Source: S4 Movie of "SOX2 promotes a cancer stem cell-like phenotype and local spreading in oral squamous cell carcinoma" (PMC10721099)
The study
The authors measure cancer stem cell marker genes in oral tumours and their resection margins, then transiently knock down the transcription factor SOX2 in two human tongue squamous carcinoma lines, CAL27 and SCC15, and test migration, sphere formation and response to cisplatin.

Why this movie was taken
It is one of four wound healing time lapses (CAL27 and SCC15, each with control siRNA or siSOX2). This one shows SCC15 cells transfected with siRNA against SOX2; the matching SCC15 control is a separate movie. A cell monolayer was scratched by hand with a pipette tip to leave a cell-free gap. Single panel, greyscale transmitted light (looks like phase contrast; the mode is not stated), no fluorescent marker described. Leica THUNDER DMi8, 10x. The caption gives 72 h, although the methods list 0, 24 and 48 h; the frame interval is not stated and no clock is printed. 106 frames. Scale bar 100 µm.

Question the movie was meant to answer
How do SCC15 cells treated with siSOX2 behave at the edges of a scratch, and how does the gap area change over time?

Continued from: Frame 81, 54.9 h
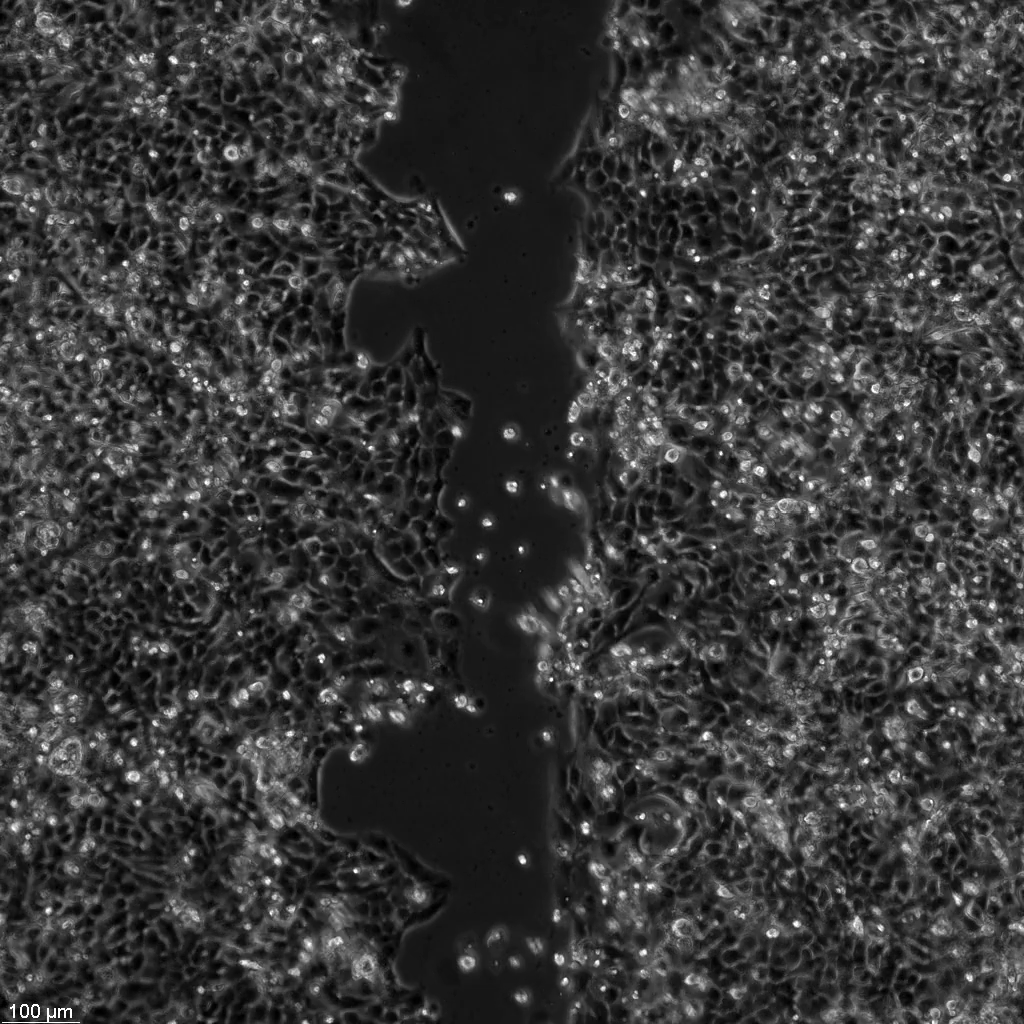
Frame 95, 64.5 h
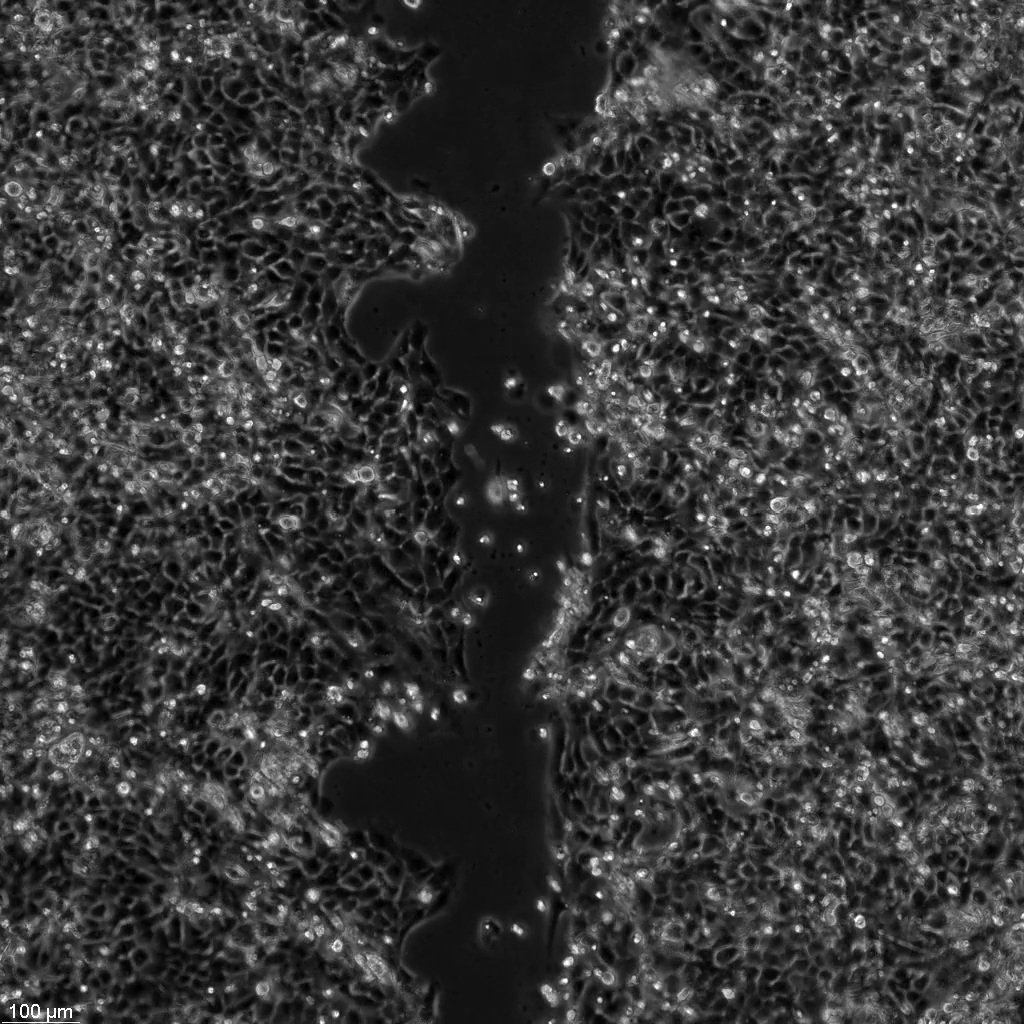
The SCC15 sheet is losing pace and now moves in only a few places. Averaged along the wound, the gap loses roughly 20 µm, or about 2 µm/h for both margins together, half the recent rate, and remains open. The uppermost lobe of the cleaner margin and a facing wedge of heaped-margin cells each gain about 40 µm, still in contact with their followers.

Above the cleaner margin's upper arc, the smooth, taut-looking edge of the leading wedge gives way by about 58 h to raised, elongated cells. The wedge broadens but its tip barely advances, so cells may be piling up instead of spreading. On the heaped margin, the raised clumps compact into a ridge along the edge and part of the bulge draws back, perhaps by contraction or loss of loose cells.

Both arc bottoms stay put, and the side-closure noted earlier has nearly stalled. The enclosed hole does shrink, to a bare patch about 50 µm across. Crowding, weaker traction, cell loss or ageing medium could explain the slowing; SOX2's part needs the control.

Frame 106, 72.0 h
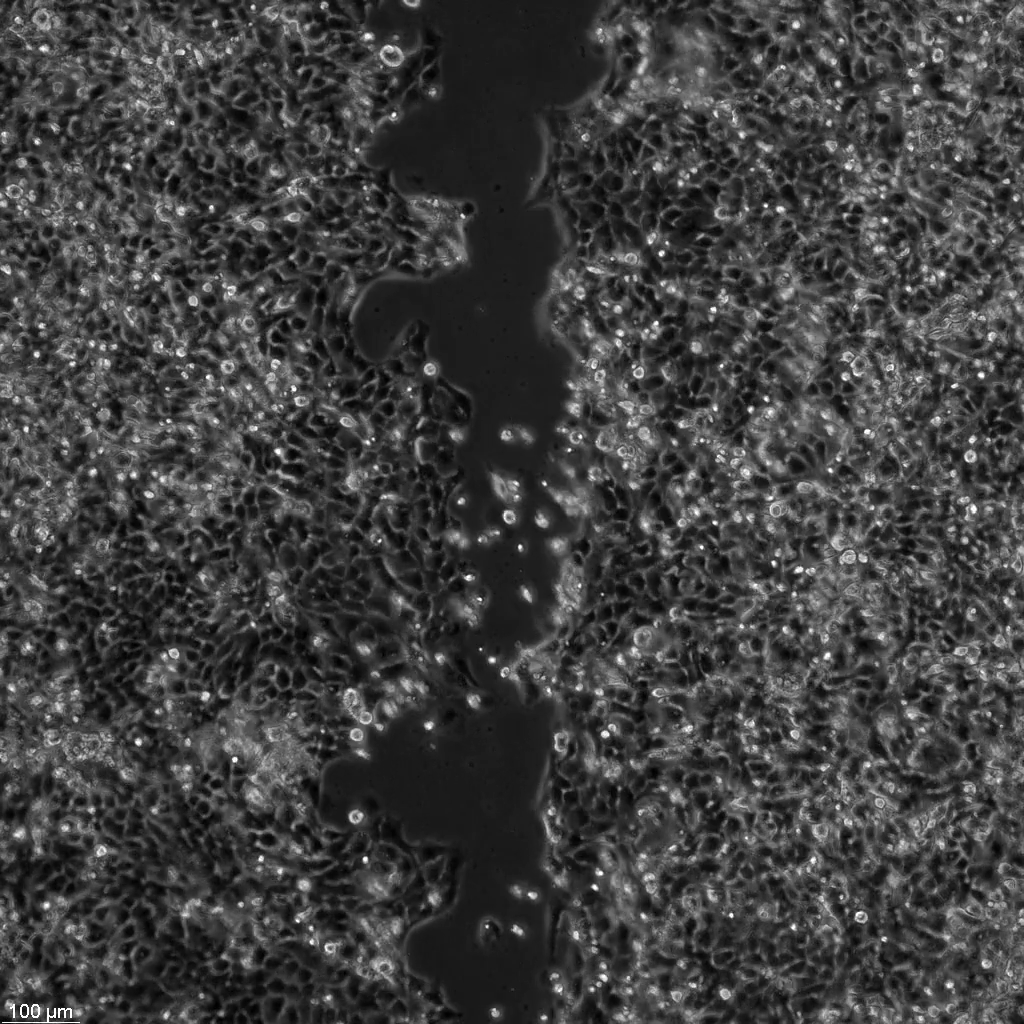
The SCC15 sheet ends the movie cohesive but unhealed, still closing at only about 2–3 µm/h for both margins together. Averaged along the wound, roughly 140 µm of the original 550 µm remains.

The two margins come closest at the waist, where the foot of the heaped ridge reaches toward the opposing cells after about 70.6 h. A few tens of micrometres or less separate them, and no stable join is clear. On the upper heaped margin, cobblestone lobes gain about 30 µm behind a smooth edge, showing that some cells still advance. The enclosed hole loses its dark, clearly bare floor and its rim blurs; it is probably almost covered, though focus leaves this uncertain.

The cleaner margin's wedge grows squarer without extending its tip, and both arc bottoms remain fixed. Cells there may lack traction or be held by edge tension. A round cell appears in the lower arc by 69.3 h and shifts before resting against its flank, supporting settling from the medium.

Whether siSOX2 slowed closure needs the control; the transient knockdown may also have waned.

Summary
SCC15 carcinoma cells behave here as a cohesive epithelium. Edge cells freed by the scratch move into open space while staying attached to their followers, probably by lamellipodial crawling and cadherin junctions, though neither is labelled. Both margins contribute about equally.

The gap starts near 550 µm and narrows at almost 10 µm/h for both margins together until about 23 h, with smooth edges giving way to lobes and wedges. By 23.3 h, flanking groups bridge a bay on the heaped margin, enclosing a hole that cells fill slowly from one side; it is still about 50 µm across at 64.5 h and probably almost covered at 72 h. Closure slows to 5–6 µm/h at 23–38 h, 4 µm/h at 38–55 h, and 2–3 µm/h after 55 h. Lobes and flanks do most of the later work, while concave arcs on the cleaner margin hardly move. Late on, raised cells gather at some edges. About 140 µm remains at 72 h, with no stable join across the gap. Cells divide in the sheet and even at a leading tip, but division's share was not measured.

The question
The movie clearly answers how these siSOX2-treated edges behave. The cells advance collectively and unevenly, with no obvious single-cell escape. Mean gap width, a proxy for area, falls by about 15% by 9.6 h, a third by 18.5 h, 55% by 37.7 h, two-thirds by 54.9 h and three-quarters by 72 h. The 0, 18.5, 37.7, 54.9 and 72 h frames show this best.

The matching SCC15 control starts at about 470 µm and, if its movie also spans 72 h, is half closed by 24 h, about 95% closed by 48 h and closed but for one small hole at the end. It does not show the long slowing at large gap widths. Neither movie has a clock and their frame counts differ, so early rates cannot be compared safely, but the control is also far ahead frame for frame. Its cells advance as a similar lobed sheet, so siSOX2 is associated with slower, incomplete closure and not with a switch to single-cell movement. The CAL27 siSOX2 wound also ends wider than its control. In other oral cancer cells, forced SOX2 expression speeds wound closure (PMC6275038), which agrees. One wound per condition cannot prove cause: replicate wounds and proof of knockdown over time are needed. Migration and proliferation cannot be separated, and the late slowing does not follow simply from a transient knockdown wearing off.

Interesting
1. Concave arcs on the cleaner margin stay nearly fixed while neighbouring lobes advance (18.5–72 h). In other epithelia, cells crawl at convex edges and use purse-string contraction at concave ones (PMC12527913), or the tip may have damaged the substrate here. Smooth recesses also linger in the control, so they do not require SOX2 loss. The stalling is clear; its cause is uncertain. Live actin and myosin imaging, laser cuts of the rim and removable-barrier wounds on fresh matrix would separate these.

2. The bridged hole fills from the bridge side while its far rim stays smooth and slow, and remains partly open for over 40 h (23–64.5 h). This suggests local crawling with little net ring contraction, or a floor that cells grip poorly; I am moderately confident of the first. A small hole also persists in the control. Rac or Arp2/3 inhibition could be compared with myosin inhibition in holes of defined size, with and without fresh matrix.

3. Closure slows as raised or rounded cells gather at some edges (54.9–72 h), while some round cells in the sheet persist for hours, far longer than the divisions seen nearby. Crowding, extrusion, death or ageing medium could contribute. The slowing is well supported; the link is tentative. Nuclear tracking, EdU, a caspase reporter and medium renewal, in control and siSOX2 cells, would test it.

